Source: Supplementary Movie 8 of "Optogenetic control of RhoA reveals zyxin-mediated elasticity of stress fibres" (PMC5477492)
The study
The authors use light to recruit a RhoA-activating protein (the DH domain of the GEF LARG) to the plasma membrane in a chosen region of a living fibroblast, and study force generation and the mechanics of actin stress fibres.

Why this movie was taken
It is meant to show how material along stress fibres behaves when RhoA is activated locally. One NIH 3T3 fibroblast expresses mApple-α-actinin (greyscale, single panel), an actin crosslinker that labels puncta along stress fibres. The optogenetic proteins are not shown. The standard protocol is 15 min before activation, 15 min of 405 nm pulses in the region marked by a white box, and 15 min afterwards, with an image every 20 s. The exact on and off times for this cell are not stated. The printed clock (min:s) runs from 00:00 to 45:20. Scale bar 10 µm.

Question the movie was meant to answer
Do α-actinin puncta along stress fibres move or change spacing during local RhoA activation, and if so, where and how?

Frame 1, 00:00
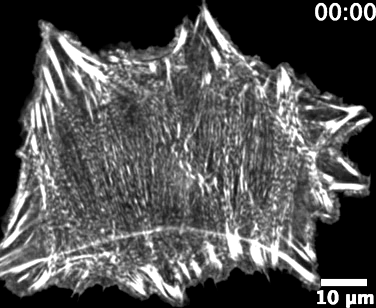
This fibroblast is well spread and already under steady tension before any local RhoA activation; no activation box is drawn yet. Its stress fibres are contractile actin bundles in which, from other work, α-actinin crosslinks actin in puncta that alternate with myosin II-rich segments, roughly like muscle sarcomeres but less regular. Here mApple-α-actinin picks out many near-parallel, punctate fibres crossing the cell body, and a long, gently arched bundle running behind one ruffled margin, between the cell's corners. The label is strongest in thick wedges at the periphery, probably where fibres end at focal adhesions that pass their pull to the substrate. The margin curves inward between pointed, anchored corners, as expected when contraction is resisted at a few adhesion sites.

RhoA normally sets this tension: through ROCK it raises myosin light-chain phosphorylation, and through formins such as mDia it promotes actin assembly. Recruiting the LARG DH domain to one patch of membrane should raise contractility there alone. The puncta then act as markers built into each fibre: closer spacing would mean local shortening, wider spacing stretching, and drift at constant spacing would mean transport of the fibre. One frame gives positions, not motion, so this is the baseline.

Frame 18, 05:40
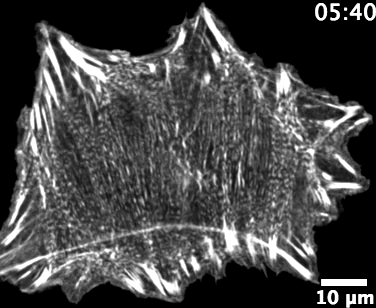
The fibroblast is still in its resting, pre-activation state, with no box drawn, and its cytoskeleton is turning over under steady tension. The parallel fibres keep their layout and the pointed corners on the far side hold, so pull and adhesion are roughly balanced. α-Actinin puncta do not converge on any site. On the flank nearer the toothed margin they creep together toward the far side by about 0.5–1 µm, while those on the other flank hardly move, which fits slow transport of whole fibres.

The edge is busier. Along the concave margin between the two upper corners, the ruffled fringe thins back to a smoother arc, while a lobe pushes out from the opposite margin; Rac/Arp2/3-driven actin assembly probably powers such protrusions. Near the lower arched bundle, the thick α-actinin wedges creep inward by about 1 µm, and one becomes narrower, consistent with adhesions sliding or partly disassembling under existing myosin pull. The irregular chain of bright α-actinin in the cell centre dims only in step with the rest of the cell, so that is mostly bleaching rather than lost crosslinker. Any RhoA effect must exceed this background creep.

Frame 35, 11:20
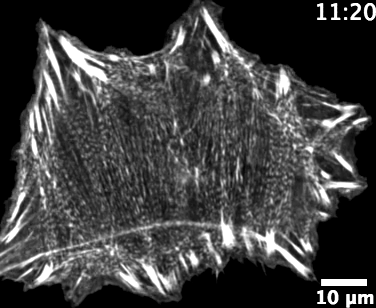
The fibroblast is still at rest, with no activation box drawn, and its lower margin keeps up the slow inward creep seen earlier. The arched bundle and the α-actinin wedges joined to it move a further 0.5–1 µm or so toward the cell centre, while the thick wedges at the opposite upper corner barely move, so this is not drift of the whole cell. The bundle stays continuous and keeps its curve, as expected if myosin pull slightly exceeds what these adhesions hold; sliding adhesions or growth of actin at the fibre ends could both allow it.

Some brighter α-actinin patches in the lower central fibres shift slightly the same way, with no clear focus of convergence, which looks more like slow transport than local shortening. Individual puncta are too crowded to measure spacing.

At the edge, a thin fringe spreads around the upper apex while a small lobe on the flank withdraws, probably local Rac-driven protrusion and retraction. RhoA-driven motion should therefore be faster than this creep or differently directed.

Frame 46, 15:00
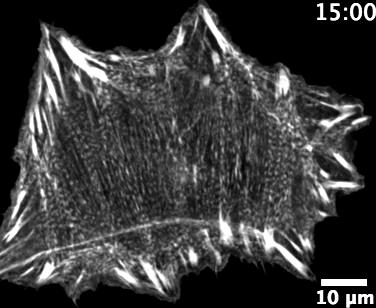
The fibroblast is still in its resting state with no activation box drawn, so this is probably close to the last baseline before RhoA is raised. The arched bundle keeps moving toward the cell centre by roughly 0.4–0.7 µm, and the α-actinin wedges joined to it follow by about as much. The opposite upper-corner wedges again hold still. The bundle stays continuous and moves gradually, at about 0.15 µm per minute, which fits steady myosin pull on slowly yielding adhesions rather than a sudden release.

Across the parallel fibres, α-actinin puncta show no convergence: those on the flank nearer the toothed margin keep creeping in the same direction as the arch, and those on the other flank stay nearly still. The patchy chain in the cell centre has thinned to a short bright rod beside a faint diffuse patch, while the whole cell dims by bleaching, so remodelling rather than a large loss of crosslinker is likely.

The membrane edge turns over faster than the fibres. The fringe at the upper apex withdraws, while ruffles return along the concave margin beside it. One lower lobe shrinks to a narrow point, as expected where membrane retracts around a remaining attachment.

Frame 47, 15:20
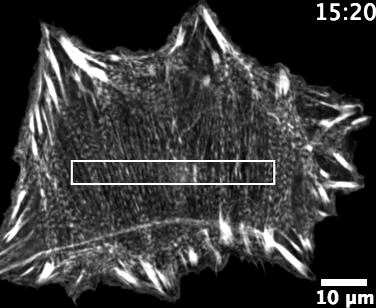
Local RhoA activation has probably just begun: the box now appears, so light should be recruiting the LARG DH domain to the membrane there, although the recruitment itself is not visible. The activated zone is a band about 44 µm by 5 µm that crosses the parallel stress fibres near mid-length. Each crossed fibre should therefore become more contractile in one short segment, while its remaining length, the peripheral α-actinin wedges and the arched bundle lie outside.

The cytoskeleton has not visibly responded in these 20 s. α-Actinin puncta inside and beside the band, the bright rod in its centre and the arched bundle all hold their positions. That is unsurprising, since RhoA must still load GTP, and ROCK must then raise myosin phosphorylation before fibres shorten. This confirms 15:00 as a good baseline. If the band contracts, puncta on both sides should move toward it, and fibre outside it may stretch.

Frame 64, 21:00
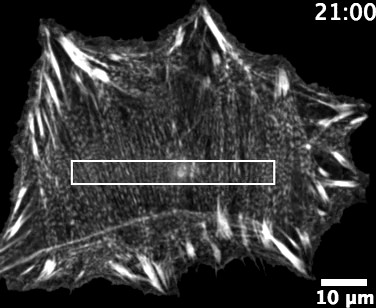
The fibroblast is now responding to local RhoA: α-actinin puncta flow toward the activated band from both sides. On the arched-bundle side the flow rises within about a minute to roughly 0.25–0.3 µm per minute, where before the box it was 0.1–0.2. On the far side puncta that were still, or creeping away, turn toward the band about half a minute later and reach 0.2 µm per minute on one flank, about 0.1 nearer the toothed margin. By 21:00 puncta have moved up to 1 µm on the far side and 1.2–1.7 µm on the other. The arched bundle bows about 1.5–1.9 µm and the nearest α-actinin wedge follows by a similar amount, while the upper-corner wedges hold. ROCK-activated myosin inside the band is the likely motor. The change in direction on the far side separates it from the resting creep.

Material straddling the band is therefore shortening: tracked points about 9 µm apart come 13–20% closer. Just outside, puncta move together with little change in spacing. Within the band α-actinin becomes brighter and less punctate, and the faint patch beside the fading rod grows. Crosslinker may be accumulating or the cell thickening; mApple photoswitching under 405 nm light could add to the early brightening.

From about 18:00 thin membrane also spreads between several anchored corners, probably by Rac/Arp2/3-driven assembly, so contraction in the middle coexists with an advancing edge.

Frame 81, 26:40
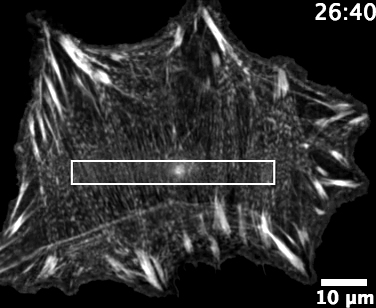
The fibroblast keeps contracting steadily: α-actinin puncta flow toward the activated band from both sides at nearly constant speed, about 0.1–0.25 µm per minute on the far side and 0.25–0.3 on the arched-bundle side. The arch bows a further 1.5–1.7 µm and the small wedges below follow by about 0.6–1 µm. Above the band, a bright α-actinin patch moves about 0.8 µm toward it, and puncta on the flank away from the toothed margin move up to 1.5 µm. The arch side moves faster mainly because its resting creep already pointed toward the band; relative to that baseline the two sides respond about equally. Probably ROCK-activated myosin shortens the fibre segments inside and reels in their neighbours, while the upper-corner anchors largely hold.

Puncta just outside the band travel together at nearly constant spacing. Nearer the far ends of the fibres on that same flank they lag behind, so fibre there lengthens, by stretching or by adding actin at the ends.

Within the band, puncta lose contrast and α-actinin becomes more diffuse, while the central patch condenses into a bright focus. This fits crosslinker and actin being carried in, although local thickening could contribute.

The ruffled fringe on the upper concave margin withdraws to a smoother arc while membrane spreads at the adjoining corners, so edge behaviour remains local.

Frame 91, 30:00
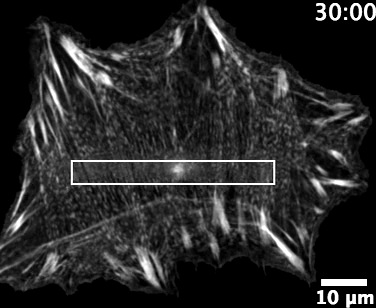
The fibroblast is still contracting toward the activated band, and about 15 minutes after the box appeared neither side shows a clear plateau. The middle of the arched bundle gradually bows about another 1 µm toward the band, roughly its previous pace, while its ends stay nearly fixed. Above the band, puncta and the bright α-actinin patch move the opposite way by about 0.3–0.7 µm, so convergence continues on both sides. Over the whole box period, tracked points that began about 9 µm apart across the band have come roughly 40–45% closer, against 10% or less in ten resting minutes. Fibre segments crossing the band have therefore shortened greatly, either by closer packing of puncta or by loss of the periodic order that has faded there.

The large α-actinin wedge nearest the band now lengthens: its inner tip advances about 1 µm while its outer end barely moves. Stretching under pull, or crosslinked actin added at the adhesion, would fit. A smaller neighbour shifts inward more as a whole, as expected if its adhesion slides. One upper-corner wedge also yields slightly, by about 0.3 µm at its inner end, though its outer end holds.

The central α-actinin focus persists, and the spacing of individual neighbouring puncta inside the band stays unresolved. Thin membrane spreads on both upper flanks while parts of the lower margin draw in slightly, so protrusion is still controlled locally.

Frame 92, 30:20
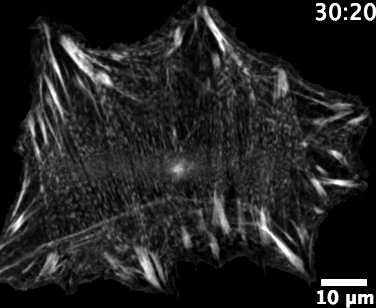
Local RhoA activation has probably just ended: the box is gone, so light should no longer hold the LARG DH domain at the membrane. The cytoskeleton has not visibly relaxed. The arched bundle keeps its bow, the α-actinin wedges below the band stay in place, and the central focus persists. Even the steady inflow hardly registers between these two frames, so less time may separate them than the clock suggests, and they exclude only an immediate recoil. The GEF must first leave the membrane, RhoA must hydrolyse its GTP, and myosin light chains must be dephosphorylated, so tension probably remains.

With the outline gone, α-actinin in and around the former band looks hazier, with less distinct puncta than in the fibres on either side. This fits accumulated or more disordered crosslinker, although cell thickening could blur it too.

This is the reference for recovery. Material moving back outward would indicate stored elastic strain; material staying put would suggest lasting rearrangement.

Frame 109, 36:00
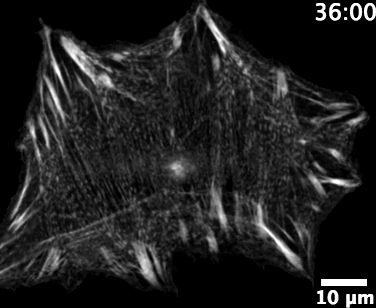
The fibroblast's two-sided contraction winds down after the box disappears. Flow toward the band continues on both sides for roughly a minute and a half, then falls away by about 33 minutes, a plausible time for RhoA to switch off and myosin to be dephosphorylated. Above the band, puncta then reverse and drift back at about 0.1 µm per minute by 36:00; the bright α-actinin patch first gains another 0.2 µm and then retreats 0.3 µm. On the arched-bundle side the flow drops from nearly 0.3 to 0.03–0.2 µm per minute, close to its resting creep. There is no sudden recoil, but the reversal on the far side fits a partial elastic return.

The diffuse α-actinin in the band fades gradually, mostly after about 32 minutes, and punctate, aligned fibres become easier to follow, probably as crosslinker redistributes; decay of a 405 nm effect on mApple could contribute. The central focus stays bright relative to its surroundings.

Below the band, the arched bundle still gains 1–1.5 µm, and two small wedges follow by nearly 1 µm as one dims, consistent with sliding or weakening adhesions. The large wedge's inner tip advances about 1.5 µm and its outer end about 1 µm, so it lengthens only slightly.

Membrane withdraws around the upper-left and right corners, leaving narrow points where anchors probably remain.

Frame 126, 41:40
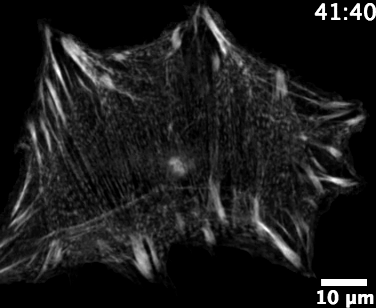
The fibroblast now moves as one sheet rather than converging: α-actinin puncta above the former band, inside it and below it all drift the same way, away from the arched bundle's margin, at about 0.1–0.2 µm per minute. The tracked patch above the band retreats about 1.1 µm, and the central focus follows by nearly 1 µm. The far-side retreat began before this interval and, on the flank that was still at rest, exceeds the resting creep, so elastic return may contribute. Because the whole field shares the motion, one-way transport explains much of it. Points on either side of the band move apart only slightly, so most of the shortening is kept. The band's haze fades to the level of its surroundings and aligned fibres remain, so no lasting break in them is evident.

The arched bundle gains about another 1 µm, a little above its resting pace, and the small wedges below follow by 1–1.3 µm. The large wedge slides inward by about 1 µm at both ends, keeping its length, as expected if its adhesion slips under continuing pull.

Thin membrane on the lower margin collapses by several micrometres between attachments, mostly after about 39 minutes. This is probably local loss of protrusion under continuing tension, since the upper-corner anchors hold.

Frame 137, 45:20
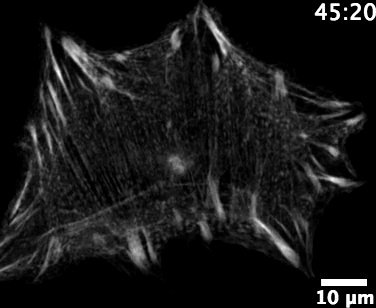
About 15 minutes after the box disappeared, the fibroblast has kept its aligned fibres but still pulls its lower side inward. The arched bundle gradually bows about another 1 µm, slightly faster than its resting creep. The large α-actinin wedge below slides inward by about 0.9 µm at both ends without changing length, probably through continued slippage of its adhesion. The lower-right wedge bends slightly further inward while its outer end largely holds, as do the upper-corner anchors.

The upper α-actinin patch moves about 0.7 µm farther from the band, which puts it back near its position at 15:20, and the central focus shifts about 0.5 µm the same way. That favours shared transport over continuing elastic recoil, though earlier partial recoil remains possible.

Overall, the two-sided flow during the box and its loss within about three minutes afterwards fit local RhoA-driven contraction, on top of independent lower-side creep. The flow and the haze reverse, but the shortening mostly does not: since 36:00, points across the former band have separated by less than a tenth, and only on the flank away from the toothed margin. Spacing between individual neighbouring puncta in the band remains unresolved.

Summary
Stress fibres in this fibroblast pull through myosin II against peripheral adhesions, while α-actinin crosslinks their actin in puncta. Before activation (00:00–15:00) the cell was already tense: the arched bundle crept about 1.5–2.4 µm inward while the upper-corner anchors held. From 15:20 to 30:00 the box marked a band across the parallel fibres, where recruited LARG DH should raise RhoA, ROCK and myosin activity. Within about a minute puncta began flowing toward the band from both sides, and by 30:00 they had moved about 3–4 µm on the arch side and 1–3 µm on the far side; the arch itself bowed about 4.5 µm. α-Actinin in the band became brighter and hazier. Contraction inside the band therefore drew material in from both sides, added to the resting creep.

After 30:20 there was no abrupt recoil. Inflow lasted about 1.5 minutes more, then stopped by about 33 minutes; puncta on the far side reversed, and the haze faded as aligned fibres reappeared. Later the whole field drifted one way, and the lower bundle went inward by about another 3 µm as its adhesions slid and the nearby membrane collapsed.

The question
Answered for movement, partly for spacing. α-Actinin puncta move toward the activated band from both sides, at about 0.1–0.25 µm per minute on the far side and 0.25–0.3 on the arch side. The best evidence is timing and direction: far-side puncta were still or creeping away before the box, turned toward the band soon after 15:20, and turned back at about 33 minutes. The arch-side motion began earlier and continued later, but was clearly faster during the box. Just outside the band puncta travel together with little change in spacing. Across the band, points about 9 µm apart come 13–20% closer by 21:00 and about 40–45% by 30:00, so shortening is concentrated there. On one flank the far ends of the fibres lengthen by about a quarter. Spacing of individual neighbouring puncta inside the band is not resolved, because they lose contrast as they crowd together; tracking single fibres at the original resolution would be needed.

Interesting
1. The flow reverses but the shortening mostly stays: across the band less than a tenth is regained by 45:20. The fibres may return partly by elasticity while the band is rearranged for longer. Confidence is high on the flow reversal, moderate on the retained shortening because the whole cell also drifts. Test: follow single fibres for longer after light-off, with and without myosin inhibition.

2. A faint α-actinin patch already present at 15:00 condenses into a bright focus during the box, and stands out from its surroundings to 45:20; its dimming follows overall bleaching. Crosslinked actin may have been compacted beyond easy reversal. Confidence is moderate that it persists, low on cause, since thickening could contribute. Test: image actin and myosin with a volume marker, and measure α-actinin exchange by FRAP.

3. The large lower wedge lengthens inward from about 6.5 µm at 15:00 to about 9 µm by 30:00–36:00, then slides inward at roughly constant length. Tension may first reinforce or stretch the adhesion, which then slips. Confidence is moderate on shape, low on mechanism. Test: image paxillin or vinculin with traction forces, with and without ROCK inhibition and in unactivated cells.

